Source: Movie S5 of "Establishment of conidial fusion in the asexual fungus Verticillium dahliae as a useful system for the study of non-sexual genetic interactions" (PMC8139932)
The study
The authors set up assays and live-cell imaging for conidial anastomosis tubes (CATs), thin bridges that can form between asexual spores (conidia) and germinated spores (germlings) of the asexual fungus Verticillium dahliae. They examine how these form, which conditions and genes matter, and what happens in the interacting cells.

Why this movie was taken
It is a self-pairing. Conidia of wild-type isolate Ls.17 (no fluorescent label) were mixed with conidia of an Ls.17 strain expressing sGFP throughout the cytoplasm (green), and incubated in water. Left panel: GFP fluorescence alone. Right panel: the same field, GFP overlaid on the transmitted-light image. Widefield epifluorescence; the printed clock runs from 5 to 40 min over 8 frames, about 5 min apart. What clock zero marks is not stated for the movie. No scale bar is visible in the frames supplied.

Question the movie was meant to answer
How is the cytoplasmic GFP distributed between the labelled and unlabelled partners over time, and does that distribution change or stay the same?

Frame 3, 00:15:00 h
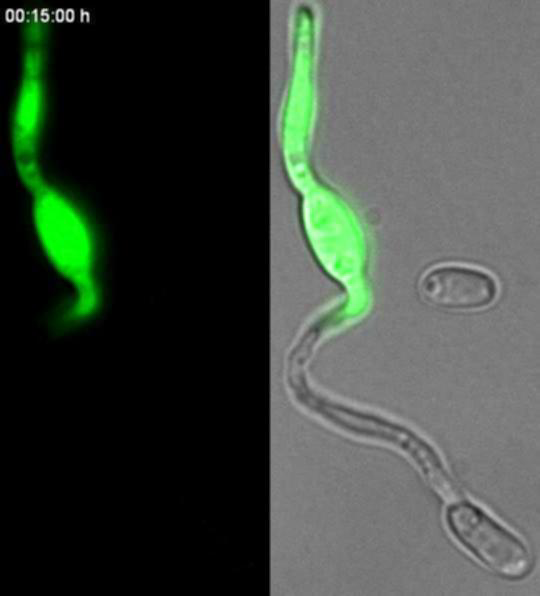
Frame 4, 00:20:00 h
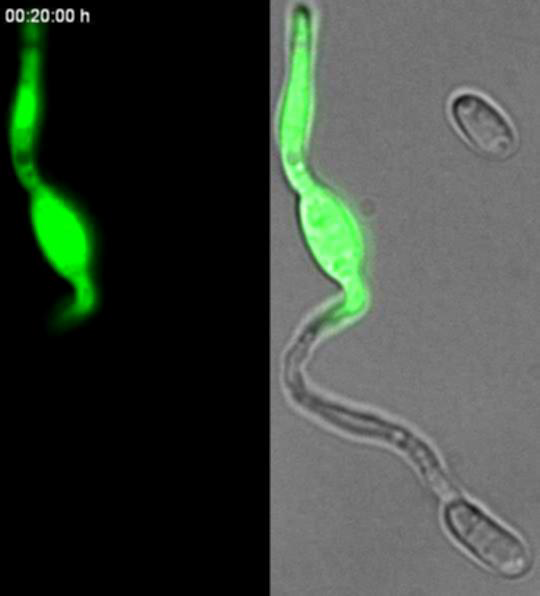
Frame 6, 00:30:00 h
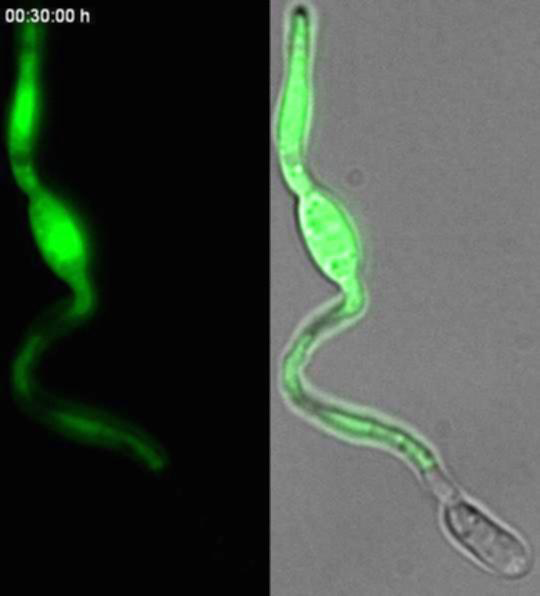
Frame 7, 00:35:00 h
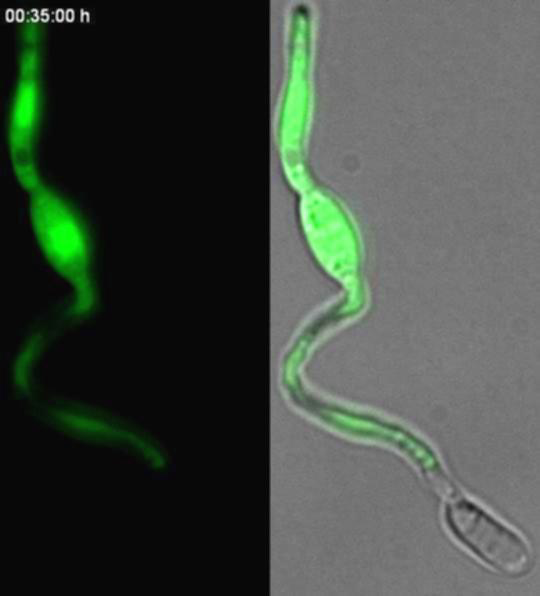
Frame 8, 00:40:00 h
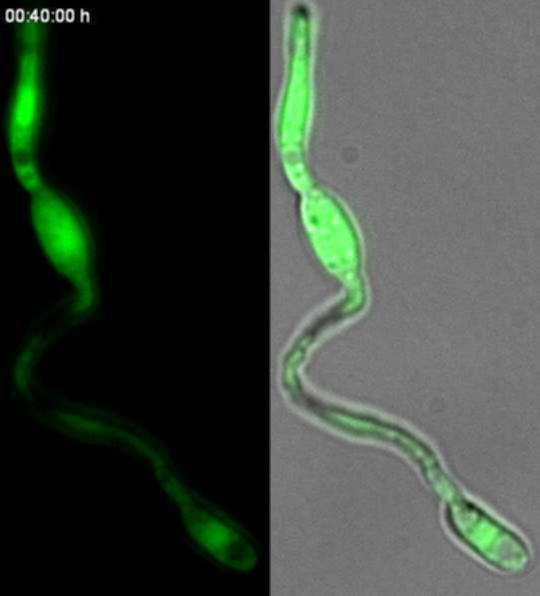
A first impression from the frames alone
After the tubes join, sGFP stops at a second barrier before the recipient spore, which opens minutes later. Seen: at 30 and 35 min sGFP fills much of the partner's tube but ends abruptly at the same place short of the conidium, which is dark; by 40 min it has crossed and filled much of the spore. Established: free GFP diffuses along a tube this short in much less than five minutes, and fungal septal pores can be plugged reversibly. Inference: a closed septal pore, or another barrier inside the partner, controlled access to the spore after fusion. Anastomosis would then join compartments in sequence, and the recipient could gate what a fusion partner shares with its spore body. No cross-wall is resolved, and there is only one pair.

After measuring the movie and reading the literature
Fused fungal tubes fill in two steps
In the one fused pair filmed, green protein first filled the partner's tube, stopped at a fixed place short of its spore in two frames 5 minutes apart, then entered; the authors already describe this pause and attribute it to a cross-wall.

Not tested: no wall stain, plug marker or fast imaging exists for this pair, so the septum and its pore opening rest on the authors' identification and inference.

In the one pair filmed, two germlings of the same strain, one filled with free GFP, touch and fuse. Until 25 min no GFP passes the contact zone. At 30 and 35 min it occupies the partner's tube and ends abruptly short of the spore; by 40 min neck and spore are green. The half-height edge is at 386.8 and 385.6 px along the path, with the 80-20% fall over 6-7 px, and spore signal above background is 0.16 and 0.0 levels against a tube of 63 and 49. At 40 min the spore region averages 36.8 against a background of 1.1. The overlay shows the same, though it displays the same fluorescence.

One measurement limits this. The frame 7 spore is perfectly flat (SD 0.00), so dark levels were clipped or flattened. A small leak could be hidden. A large, stationary step remains. Contact to edge is roughly 17 um by the published bar; free GFP should cross it in tens of seconds (assumed diffusion coefficient, inference), so a barrier is needed.

The likeliest barrier is a septum with a shut or strongly restricted pore. The transmitted image has a stable boundary between granular tube and pale neck at ~385-390 px in all of frames 4-8, where the GFP stops. Against this, no clear cross-line is resolved and nothing visible changes when GFP crosses, so a blocking vacuole remains possible at about 10%.

The finding is already published. The paper says temporary restriction of flow was often seen within the tubes or recipient young hyphae at septa, without giving a count among its 47 fusions, and cites the septal pore's known role. Fig. 4a shows this pair with arrows on the septum at the stopping place. The supplement texts add nothing. The added idea, that the recipient gates access to its spore body, is untested: one pair cannot separate regulated opening from passive unplugging.

None of the five other movies opened carries free GFP, so repetition cannot be tested. In Fusarium the same assay was described as immediate mixing. Hex1 at V. dahliae septa and plugged pores in some unwounded Zymoseptoria cells offer a candidate mechanism only.

In Fig. 4a the bright-field row seems offset by one frame from the merge row; this does not alter the conclusion.

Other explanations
(a) A vacuole or organelle blocks the neck without a septum (about 10%). For: the neck is pale and no cross-line is resolved. Against: the boundary stays at one place in frames 4-8 and the authors call a septum. A body lodged in a septal pore is a variant of the main reading. (b) Strong restriction with faint leakage rather than full closure: not excluded, because dark levels look clipped or flattened in frame 7; it still needs a barrier and is included in the main reading. (c) No barrier, only a display threshold hiding a graded profile (about 2%): against, 80-20% fall over 6-7 px and same edge in two frames with different display floors. (d) Slow continuous front (about 2%): against, edge did not advance (386.8 to 385.6 px). (e) Focus or drift (about 1%): neck and spore outlines stay visible at frames 6-8.

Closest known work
PMC8139932 (source, opened): same pair, same pause, same explanation; nothing observed here is left as new. PMC5937734 (Fusarium oxysporum CATs, passages opened): same GFP-by-wild-type assay, immediate flow and mixing; passages read describe no second hold. PMC7762394 (V. dahliae Hex1, passages opened): Hex1-sGFP at septa, presumed conditional pore sealing; not a pause in germling fusion in passages read. PMC5656841 (Zymoseptoria, passages opened): a single Hex1 dot, read as a closed pore, in 7.6% of unwounded cells, and plugging induced by ATP depletion; shows pores can be closed without wounding, in another fungus and not after fusion.

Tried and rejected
Slow front, graded profile, repeated frames and drift: tested and rejected. Search for a cross-wall line in the transmitted image: no clear line, only a stable tube-to-neck boundary. Lateral tube edge as a blur yardstick: 80-20% widths not usable because the tube curves and is skewed. My earlier argument that the raised black level rules out clipped spore signal was withdrawn (frame 7 spore SD 0.00). Tube signal falls from frame 6 to 7 while the donor also falls (84.9 to 74.0); bleaching, scaling and exchange cannot be separated. S1, S2, S3, S6, S7 give no free-GFP test; in S7 diffuse H1-sGFP from the degraded nucleus stays within the recipient spore in the frames viewed, but it may be in a vacuole, so it was not used.

